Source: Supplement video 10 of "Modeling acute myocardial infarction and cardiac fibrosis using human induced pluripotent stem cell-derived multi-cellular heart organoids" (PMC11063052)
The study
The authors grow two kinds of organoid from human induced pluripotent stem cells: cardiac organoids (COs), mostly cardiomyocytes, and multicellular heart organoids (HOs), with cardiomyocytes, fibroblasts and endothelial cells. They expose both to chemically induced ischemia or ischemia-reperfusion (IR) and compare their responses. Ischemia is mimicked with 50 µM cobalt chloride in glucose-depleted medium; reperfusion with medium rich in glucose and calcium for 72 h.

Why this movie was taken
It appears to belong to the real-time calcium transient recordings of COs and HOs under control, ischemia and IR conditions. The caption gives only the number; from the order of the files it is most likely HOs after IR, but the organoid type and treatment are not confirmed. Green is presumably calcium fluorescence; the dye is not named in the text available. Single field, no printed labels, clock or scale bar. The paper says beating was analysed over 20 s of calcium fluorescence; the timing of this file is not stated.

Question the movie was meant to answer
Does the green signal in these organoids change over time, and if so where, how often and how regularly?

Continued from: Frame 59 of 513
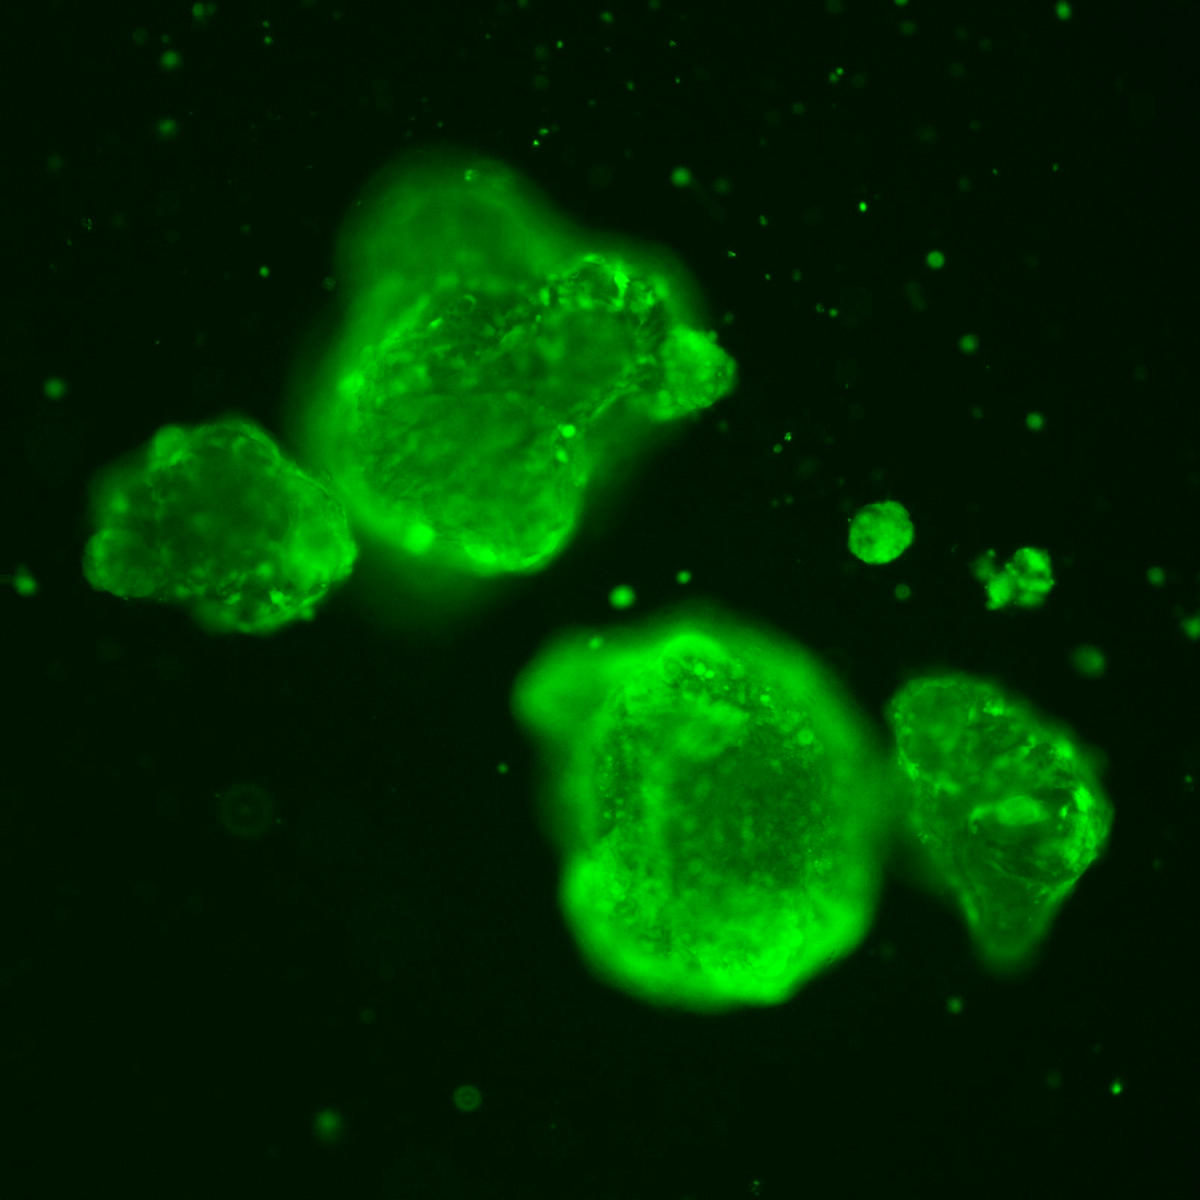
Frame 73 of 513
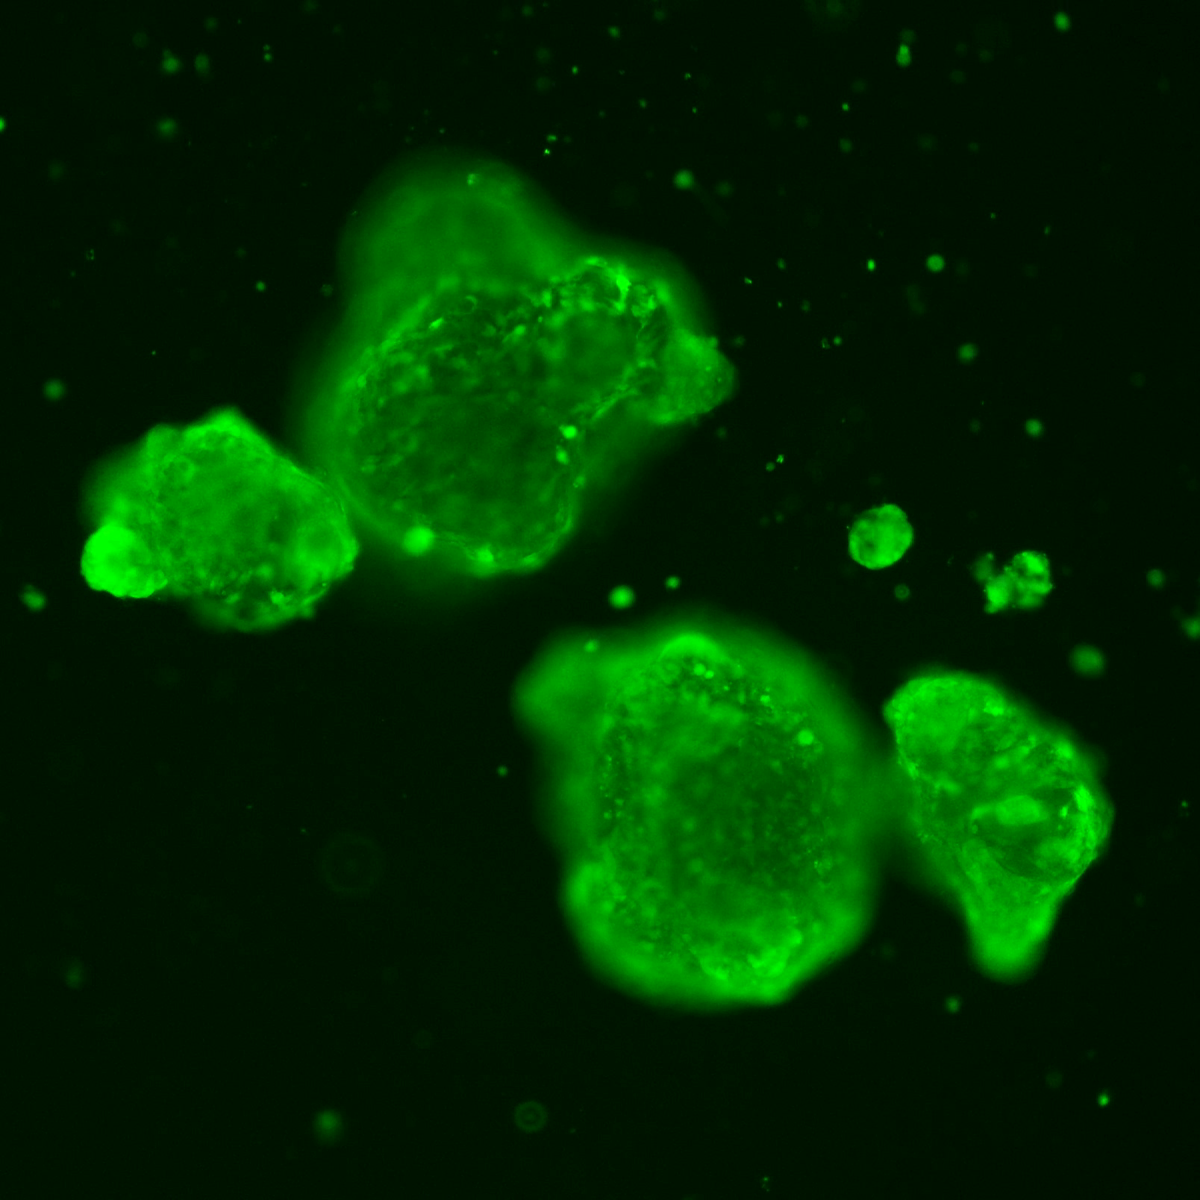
The two smaller organoids each fire another beat, on clocks that look independent. In the upper pair, the smaller organoid stays at rest until about frame 69. By frame 71 its outer lobe has made nearly two thirds of its rise while the body has made about half, and both climb further by frame 73. The lobe therefore probably leads, though by little, and stronger release there could look similar. Its free margin rises into a peak as the tissue beneath shifts toward the outer lobe, which is good evidence of contraction. The end facing the largest organoid again barely responds.

In the lower pair, the smaller organoid fires between frames 71 and 73, about 37 frames after its last upstroke, against roughly 40 for the other. It now follows its larger neighbour's upstroke by about 14 frames, where last time it trailed by about 26. That shifting lag argues against delayed conduction across their contact.

Meanwhile the largest organoid's body finally clears most of its calcium, and the larger lower organoid relaxes steadily.

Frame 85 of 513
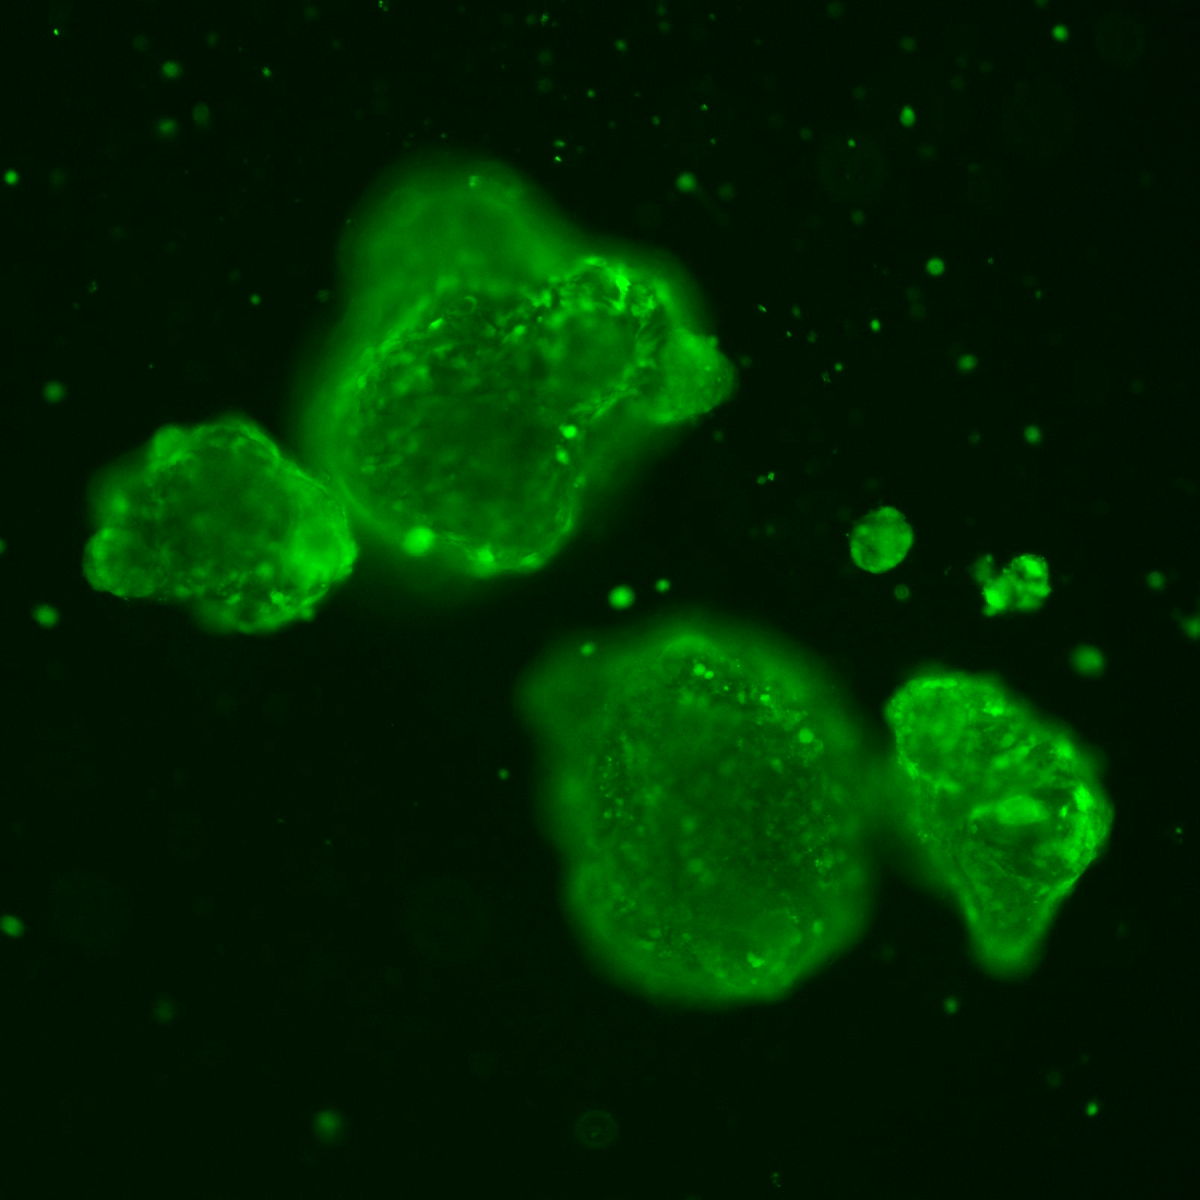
All four organoids are clearing calcium or resting, and no new beat starts, but they clear it at different speeds. The smaller organoid of the upper pair is fastest: its outer lobe and body stay bright until about frame 77, then lose most of their glow by 81 to 83. Its outline also settles back and the lobe looks less tightly rounded, which supports the earlier suggestion that the cardiomyocytes contracted and are now relaxing. The end facing the largest organoid stays bright, perhaps slightly brighter, either from a delayed calcium rise or from tissue shifting back into focus.

The smaller lower organoid holds its transient longer, dimming clearly only after about frame 81, and its larger neighbour needs roughly 25 frames to approach rest. These differences probably reflect action potential duration, SERCA activity or cell maturity, none of which the signal separates.

The free round cluster dims alongside that larger organoid, a second rough match in timing, though a shared cause remains unproven.

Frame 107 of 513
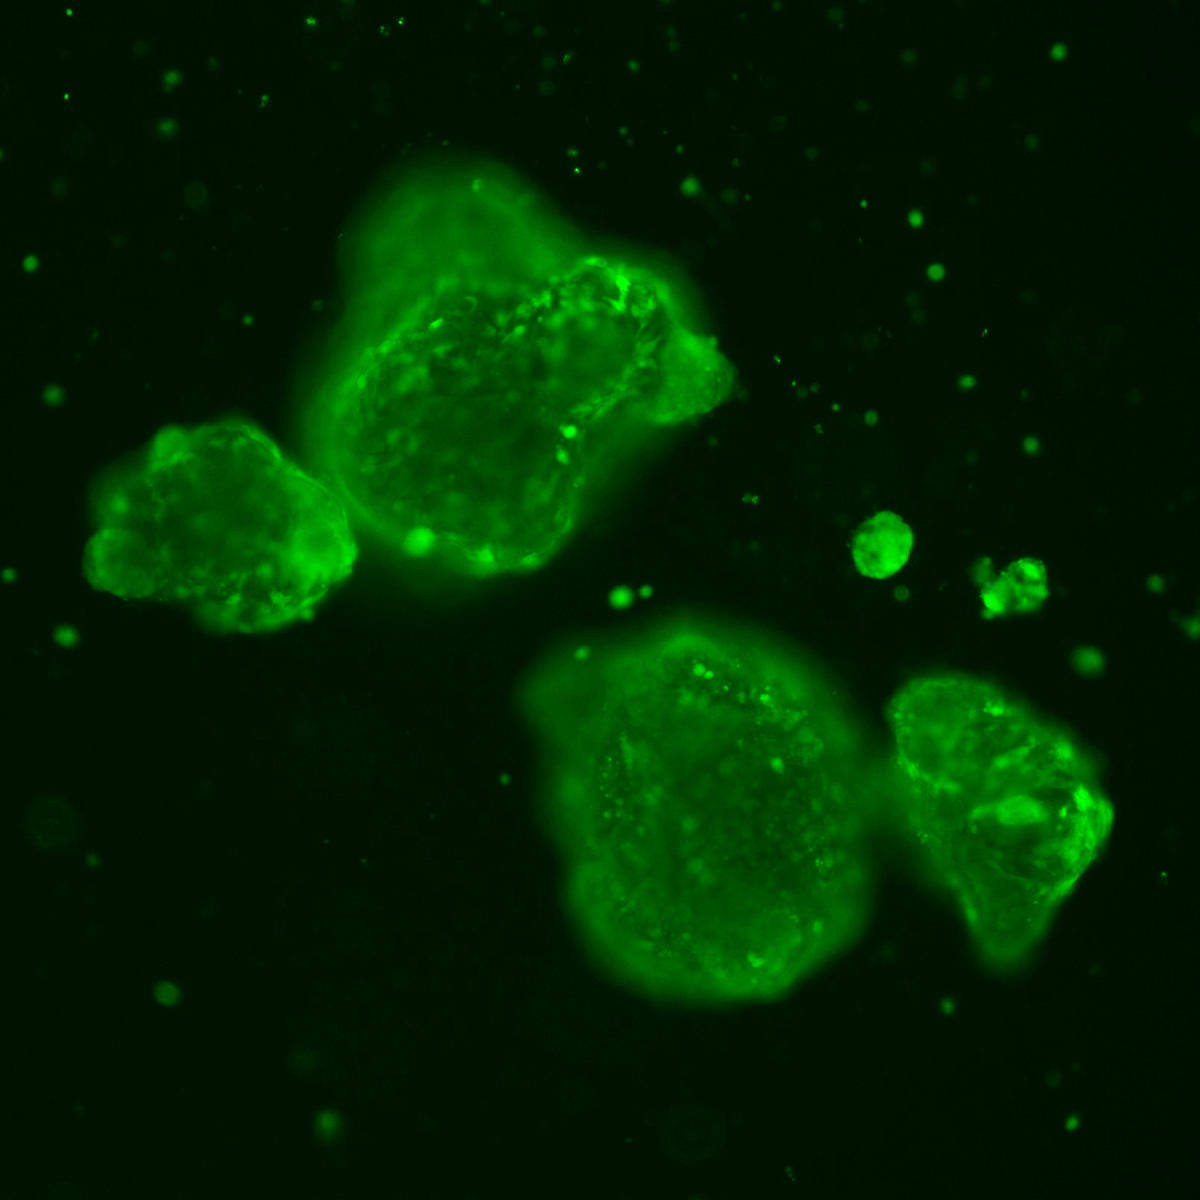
The free round cluster starts a new calcium transient while all four organoids rest or finish relaxing. It dims to baseline by about frame 100, then lights up throughout between frames 103 and 107, with no resolvable wave, as expected if its cardiomyocytes are well coupled. The irregular cluster beside it stays constant, so changing illumination is unlikely. Its upstrokes are now roughly 45 to 50 frames apart, and this time it fires while the larger lower organoid is still quiet. Their earlier near-matches therefore did not come from that organoid driving it; similar independent rhythms fit better.

The smaller lower organoid clears calcium from both ends by about frame 96, leaving its oval patch and outer margin bright. The largest organoid has gone about 60 frames without another upstroke, making it the slowest so far.

In the smaller upper organoid, the end facing the largest stays bright through rest, which weakens the earlier idea of a delayed calcium rise there and favours persistent dye or non-cycling cells.

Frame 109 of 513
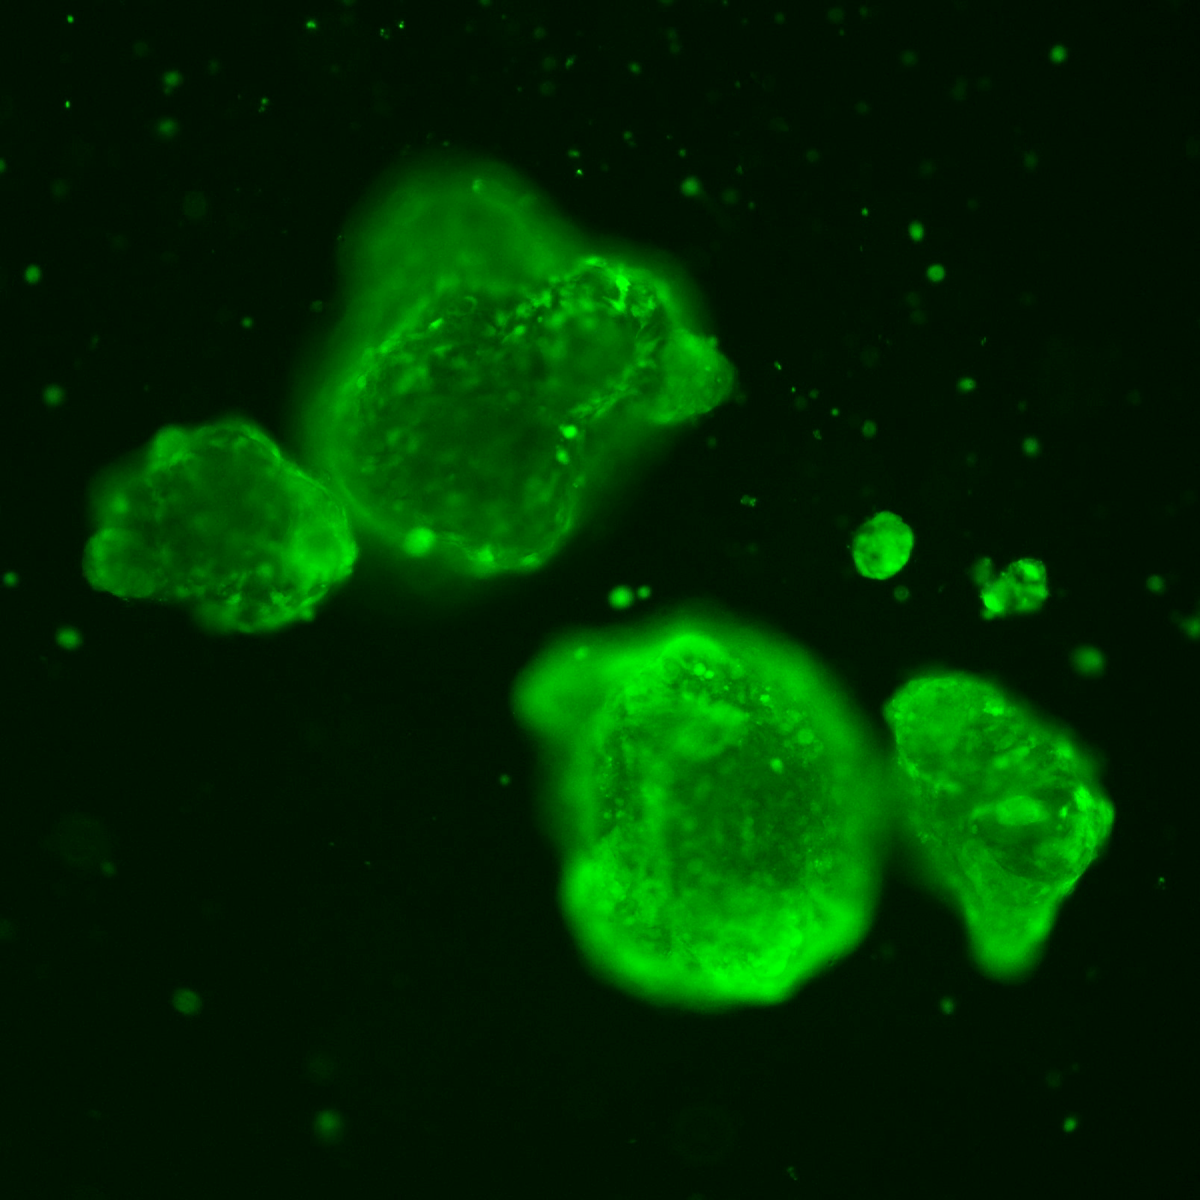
Both organoids of the lower pair fire together for the first time, yet this still fits two independent pacemakers. The larger one's upstrokes are about 50 frames apart and the smaller one's about 37, so the smaller one's lag after its neighbour has shrunk from about 25 frames to 13 and now to none, as two steady clocks would predict. Conduction across the contact could also align one beat, so the next pair should be telling: independent clocks would put the smaller organoid first.

In the larger organoid, calcium floods the rim, side lobe and lower end while a patch beside the centre stays dim for a third beat, supporting a stable region with little calcium cycling. The smaller one responds most at its two ends, and its oval patch again barely changes. Loose particles stand still until frame 108 and then jump, suggesting a repeated frame, so neither the upstroke speed nor the site of origin can be read. The upper pair stays at rest.

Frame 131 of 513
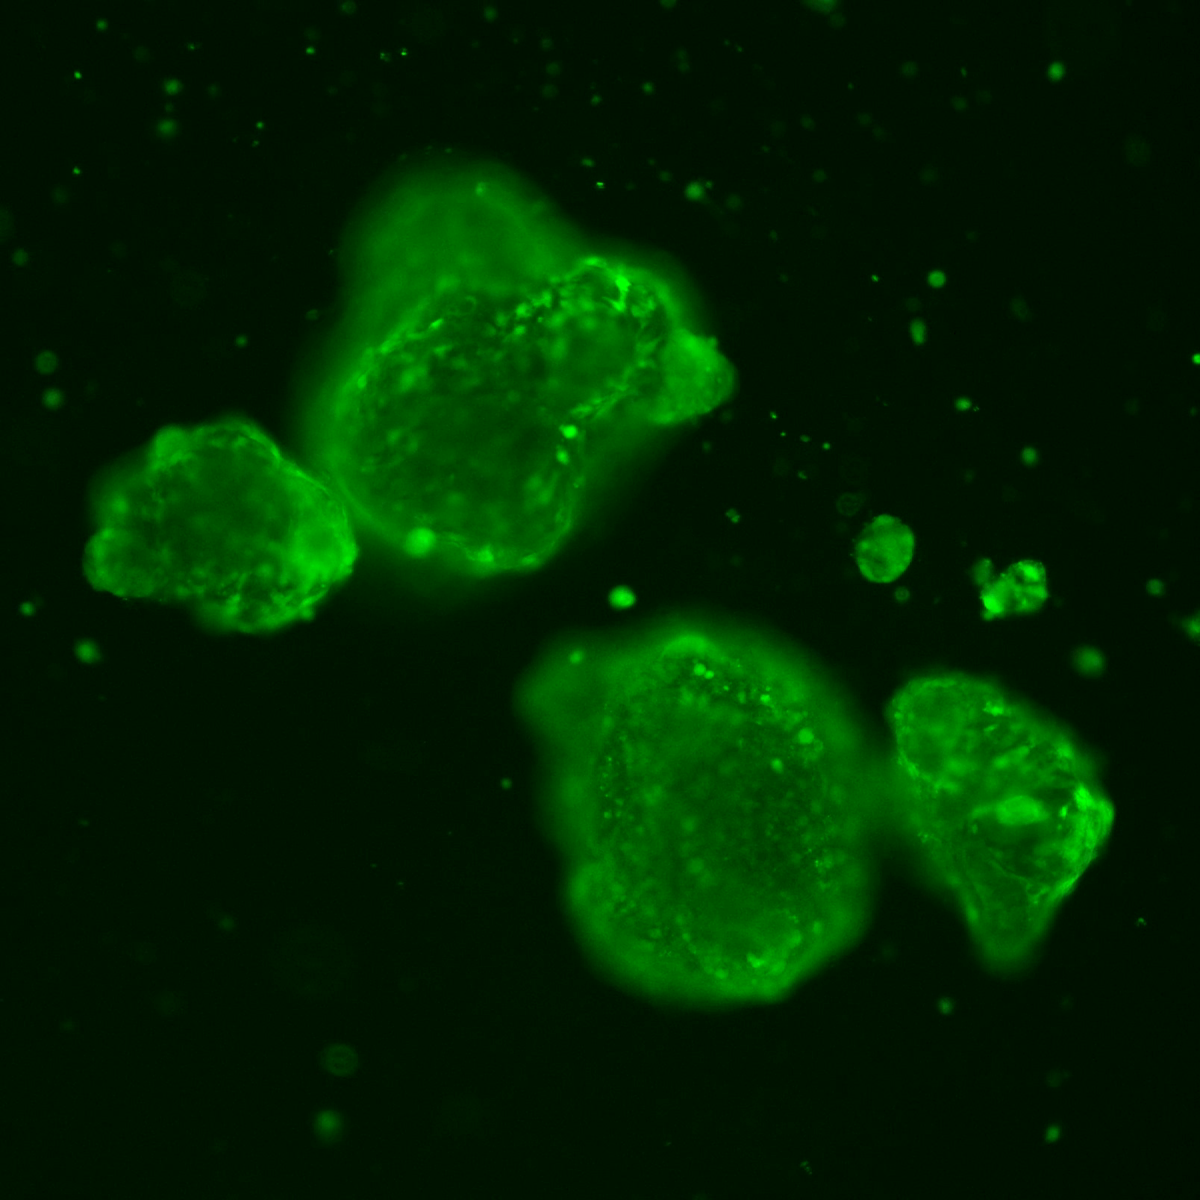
The smaller organoid of the upper pair fires its third beat about 42 frames after its second, close to the previous 40, so its pacemaker is running regularly. This rise is too quick to show an origin: the tissue is at rest at frame 109, and by frame 113 lobe and body have each made about nine tenths of their rise. It again clears calcium fastest: more than half of the glow is gone by frame 120, and it is near rest by about frame 126.

In the lower pair, the smaller organoid keeps brightening at the end nearest the free clusters until about frame 116, as its larger neighbour begins to fade. At frame 109 its opposite, tapering tip was further into its rise than that end, so the beat probably started at the tip and reached the cluster end a little later. The earlier "together" should therefore read as nearly together. Both then relax, approaching rest by frame 131.

The free round cluster stays bright until about frame 127, then dims. The largest organoid's body has now been quiet for over 80 frames, despite its neighbour's beat.

